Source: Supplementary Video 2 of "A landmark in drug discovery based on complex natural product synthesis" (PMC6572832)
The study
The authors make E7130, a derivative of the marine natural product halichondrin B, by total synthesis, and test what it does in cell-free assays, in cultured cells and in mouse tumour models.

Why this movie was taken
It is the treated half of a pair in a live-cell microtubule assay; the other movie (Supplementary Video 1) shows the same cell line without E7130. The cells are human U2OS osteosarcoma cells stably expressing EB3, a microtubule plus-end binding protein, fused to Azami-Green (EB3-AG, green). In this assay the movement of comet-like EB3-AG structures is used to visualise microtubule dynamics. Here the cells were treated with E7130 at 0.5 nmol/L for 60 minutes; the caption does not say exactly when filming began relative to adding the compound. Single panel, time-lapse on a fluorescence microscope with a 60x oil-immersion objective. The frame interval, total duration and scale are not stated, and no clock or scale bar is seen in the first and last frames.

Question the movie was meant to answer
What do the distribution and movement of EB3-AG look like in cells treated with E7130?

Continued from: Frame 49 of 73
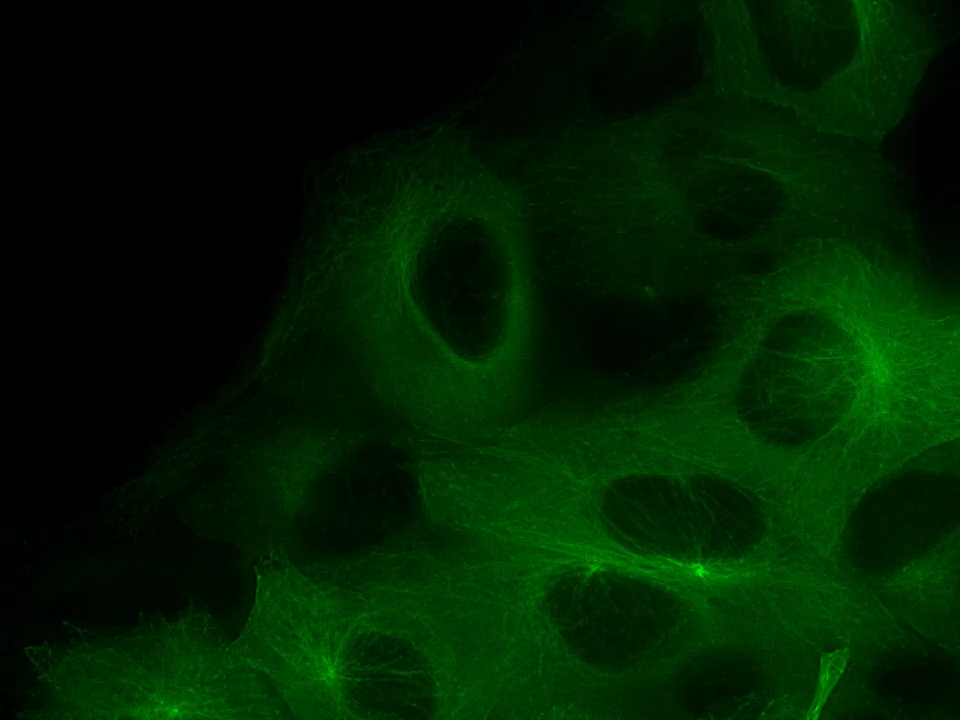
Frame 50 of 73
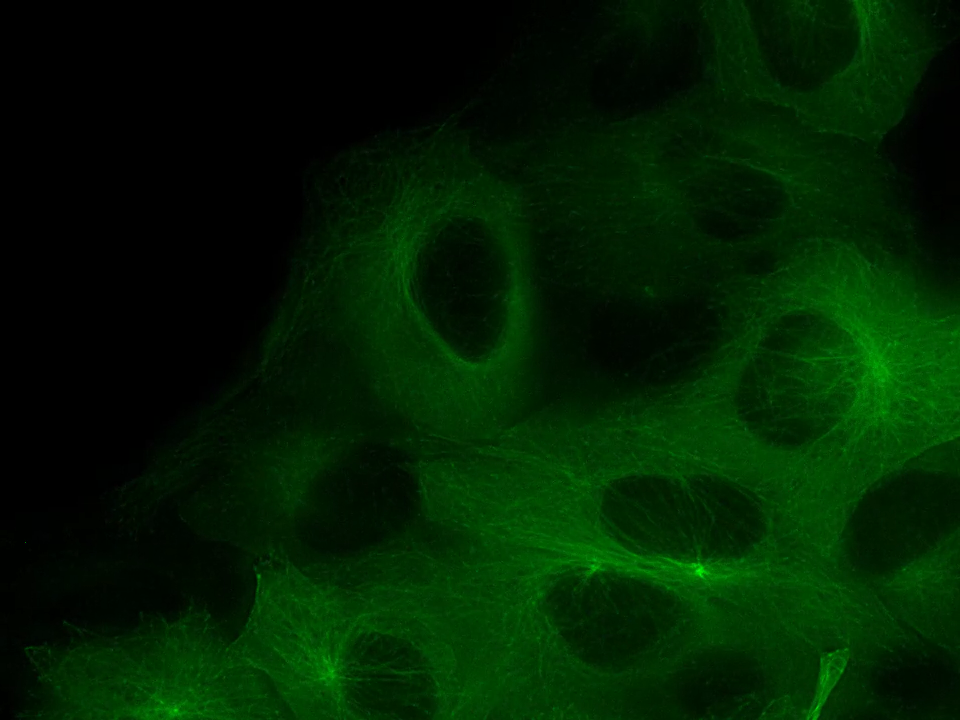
The microtubules hold their positions across this single frame step. Both centrosomes, the bundle between the neighbouring nuclei and the curved filaments over the upper nucleus can be matched almost one to one, with no visible growth or loss. EB3-AG looks about four per cent brighter in cytoplasm, fibres and nuclei alike, without sharper detail, so this is illumination or video encoding and not a sudden rise in EB3 binding.

Adjacent frames give the best chance of pairing a comet with its next position. In the untreated movie of these cells, a comet moves by much less than its own length per frame, so comets of that kind should pair easily here. Most EB3-AG specks and dashes in the cytoplasm around the upper nucleus still cannot be paired into consistent outward steps, although the filaments beside them barely move. Bending therefore explains little of the speck turnover in this step. Brief assembly at ends that E7130 soon stalls remains plausible, as does noise; fast comets missed between frames would require a longer interval than in the untreated movie.

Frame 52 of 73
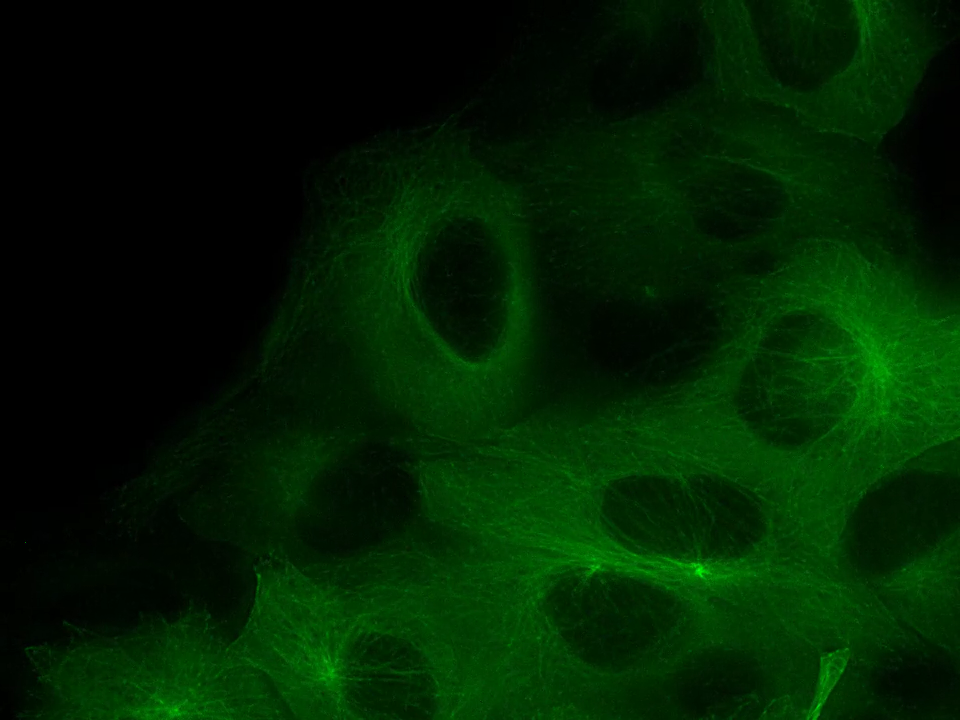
The microtubules do not detectably gain or lose length over these two frames. The curved filaments over the upper of the two neighbouring nuclei shift slightly but still converge on the same centrosome, and the bundle beside it keeps its course. The EB3-AG specks in the surrounding cytoplasm change again without forming consistent outward steps.

That steady convergence suggests the microtubules' inner, minus ends remain held. In other cells, gamma-tubulin complexes and anchoring proteins cap and tether these ends at the centrosome. Eribulin binds mainly at the opposite, plus ends, so E7130 would probably leave this anchorage intact even while it interrupts growth at the far ends. The layout fits that division, but untreated cells would also keep their anchorage, so it is not evidence that the drug is acting.

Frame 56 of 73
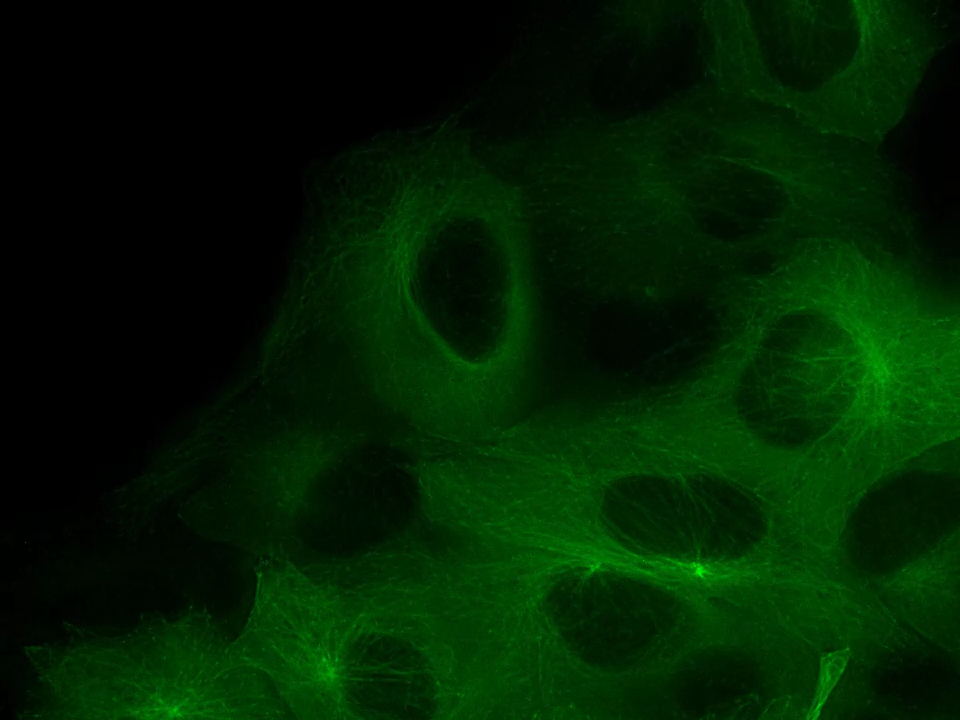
The microtubules keep their anchorage and extent over these four frames. One curved filament rising from the centrosome across the upper of the two neighbouring nuclei loosens its bend slightly, and those over the nucleus to its upper right shift a little, with no EB3-AG tip seen advancing along them. Cytoplasmic specks still turn over without outward paths I can trace.

The cells' outlines also hold steady, so any loss of plus-end growth is not visibly disturbing their shape. That is plausible because interphase cells can retain an existing array for a while with little assembly. Mitotic spindles, in other cells, turn over their microtubules much faster and need that turnover to capture and align chromosomes, so drugs of this class mainly block dividing cells. I see no mitotic cell here, so this movie cannot test that consequence for E7130.

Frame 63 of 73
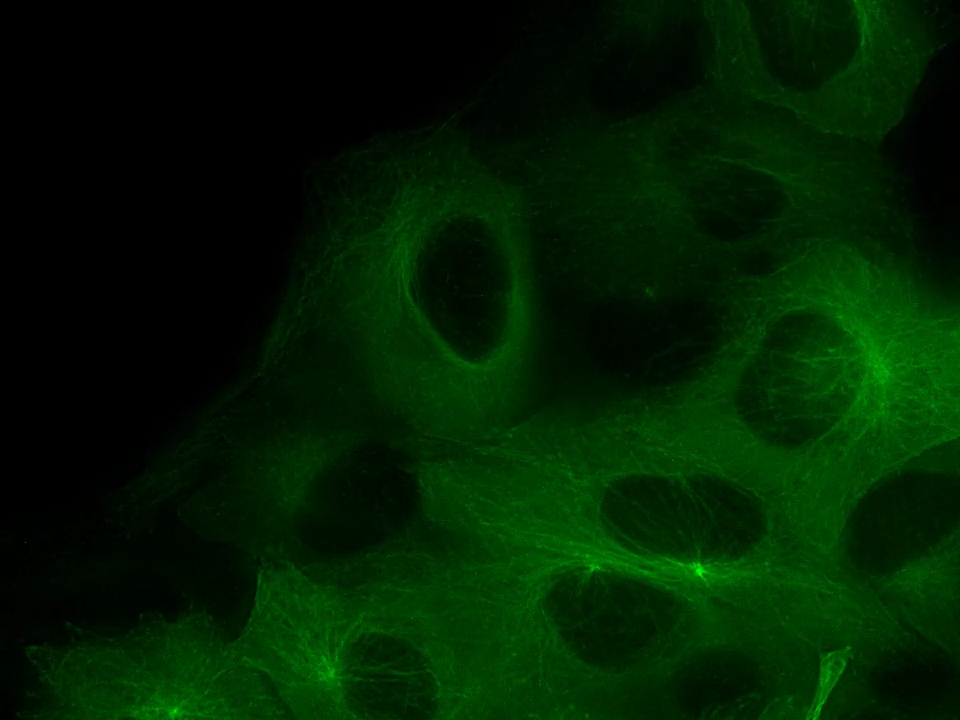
The microtubules again keep their overall extent over these seven frames. Both centrosomes and the bundle between the neighbouring nuclei hold their places, while the EB3-AG specks beside the bundle still turn over without steps I can follow outward.

The clearest change is over the nucleus to the upper right, where the filaments shift and some look more curved, with no bright tip advancing along them. A microtubule bends this way when it is pushed or sheared along its length. In other cells, motors do most of this, but an end growing against an obstacle can also buckle the polymer behind it. Bending alone therefore cannot tell stalled ends from growing ones. The absence of a visible EB3-AG tip makes motor forces the likelier cause here, though the ends may lie outside the nuclear region.

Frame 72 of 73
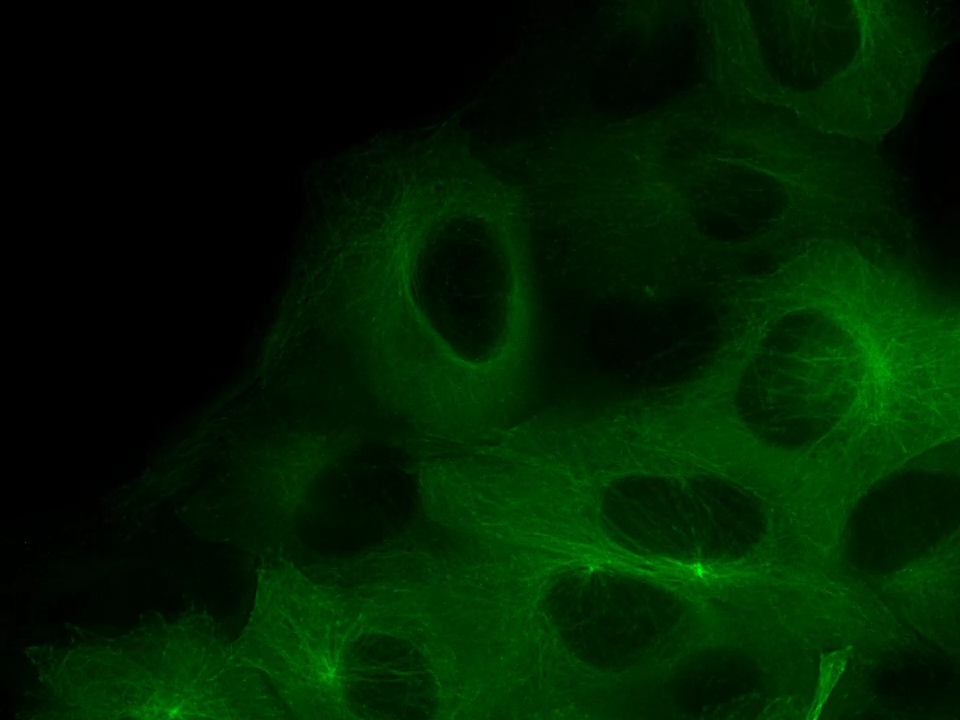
The microtubules keep their anchorage and extent to nearly the end of the movie. The two centrosomes and the bundle between the neighbouring nuclei hold their places. Filaments over the nucleus to the upper right change spacing and curvature again, with no EB3-AG tip clearly advancing along them, and most cytoplasmic specks turn over without outward tracks.

Under E7130, then, these cells show EB3-AG at centrosomes, along lattice, in the diffuse pool and in short-lived specks, with a few specks that have crept slowly along filaments. The untreated movie of the same cells shows dense streams of comets throughout, including in the dim cell. Comets of similar contrast would mostly be detectable here, so weak contrast alone does not explain their loss. The simplest reading is a preserved array whose plus ends mostly pause, with slow or brief growth at a minority.

The authors also report that E7130 reduces alpha-SMA-positive cancer-associated fibroblasts and remodels vessels in mouse tumours. Impaired microtubule dynamics in interphase cells might contribute to that, but this movie does not test it.

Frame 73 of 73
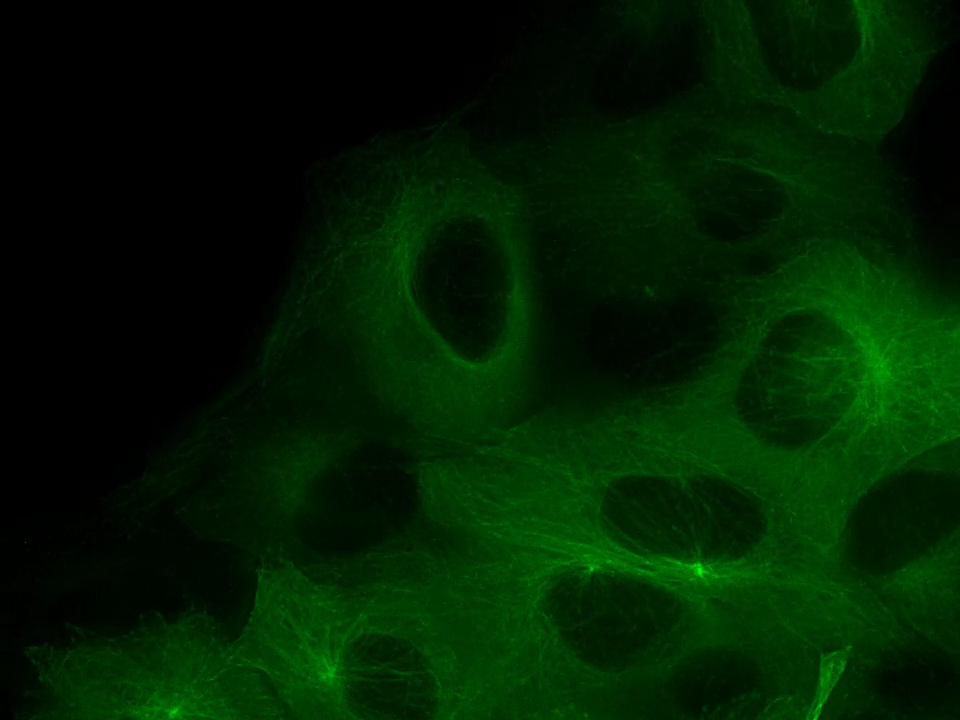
The microtubules neither gain nor lose visible length in this last single step. The EB3-AG-labelled filaments over both nuclei match almost one to one, and the centrosomes and the bundle between the neighbouring nuclei stay put. Overall EB3-AG brightness and fine detail are essentially the same in the two frames, so there is no sign of EB3 leaving the ends.

The movie therefore ends with the polymer intact under E7130 and with far fewer moving EB3-AG comets than the same cells show untreated. Mostly paused plus ends are the likely explanation, with a minority still growing slowly, although sliding microtubules could account for some of the slow specks. The matched cells rule out differences in expression level between cultures. They do not rule out effects of time or of repeated light exposure, if the untreated movie was filmed first. A mock-treated field filmed twice, and drug washout that restores the comets, would tie the loss to E7130.

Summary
In these interphase U2OS cells, microtubules are held at centrosomes while their outer plus ends would normally grow by adding tubulin. EB3 binds newly assembled lattice, so a growing end carries a moving comet. Halichondrin-class drugs, as known from eribulin, act at plus ends and suppress growth (PMC4557013).

From frame 1 to frame 73 (no clock; six frames are exact repeats), the array kept its anchorage and overall extent under E7130. EB3-AG marked centrosomes, long stretches of lattice, a diffuse cytoplasmic pool and short specks. The bundle between the two neighbouring nuclei persisted throughout. Filaments over nuclei bent and changed spacing, notably in frames 33–38 and 56–72, probably through motor forces. Most specks turned over without outward paths, but a few crept along filaments: one over the upper nucleus moved away from its centrosome from about frame 6 and had almost stopped by frame 45, and a spoke over the lower nucleus lengthened slightly. EB3-AG fell by about a tenth overall, in fibres and cytoplasm together and at the same rate as in the untreated movie, so most likely by bleaching. Plus ends that mostly pause, with slow growth at a minority, would explain this.

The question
Yes for distribution, and largely for movement. EB3-AG lies at centrosomes, along fibres, in the cytoplasm and in short specks, and is largely excluded from nuclei (frames 1, 14, 38, 52 and 73). The untreated movie shows the same field, cell for cell. There, comets stream outward in every cell; tracked the same way, 311 comet-like paths were found untreated and 11 under E7130. A search tuned to slower movement found 373 untreated and 60 treated, with the treated ones moving at about two thirds of the untreated pace per frame. Simulated comets of ordinary untreated contrast were mostly recovered in the treated movie, so faintness alone does not explain the loss. Comets are thus much rarer and the survivors slower, not wholly absent, provided the two movies share a frame interval. Expression level is matched by using the same cells, but time and repeated light exposure are not controlled.

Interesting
First, a few EB3-AG specks still creep along filaments (for example over the upper nucleus, frames 6–45). They may be plus ends growing slowly under partial inhibition, or marked lattice being slid by motors. I am confident of the movement, not its cause. Imaging tubulin with sparse fiducial marks beside EB3 would separate growth from sliding.

Second, the upper of the two neighbouring nuclei has a notched edge where centrosomal filaments cross it. Microtubules may press a groove into the nucleus, or may follow an existing fold. The overlap is clear, but force is a guess. Three-dimensional imaging with a lamin marker, then microtubule removal or dynein inhibition, would test it.

Third, two centrosomes lie close together along the bundle between these nuclei. The nuclei could belong to adjacent cells, recently divided sisters or one binucleate cell. I am unsure, because no boundary is clear. Membrane and centriole markers, plus imaging from before division, would distinguish these.

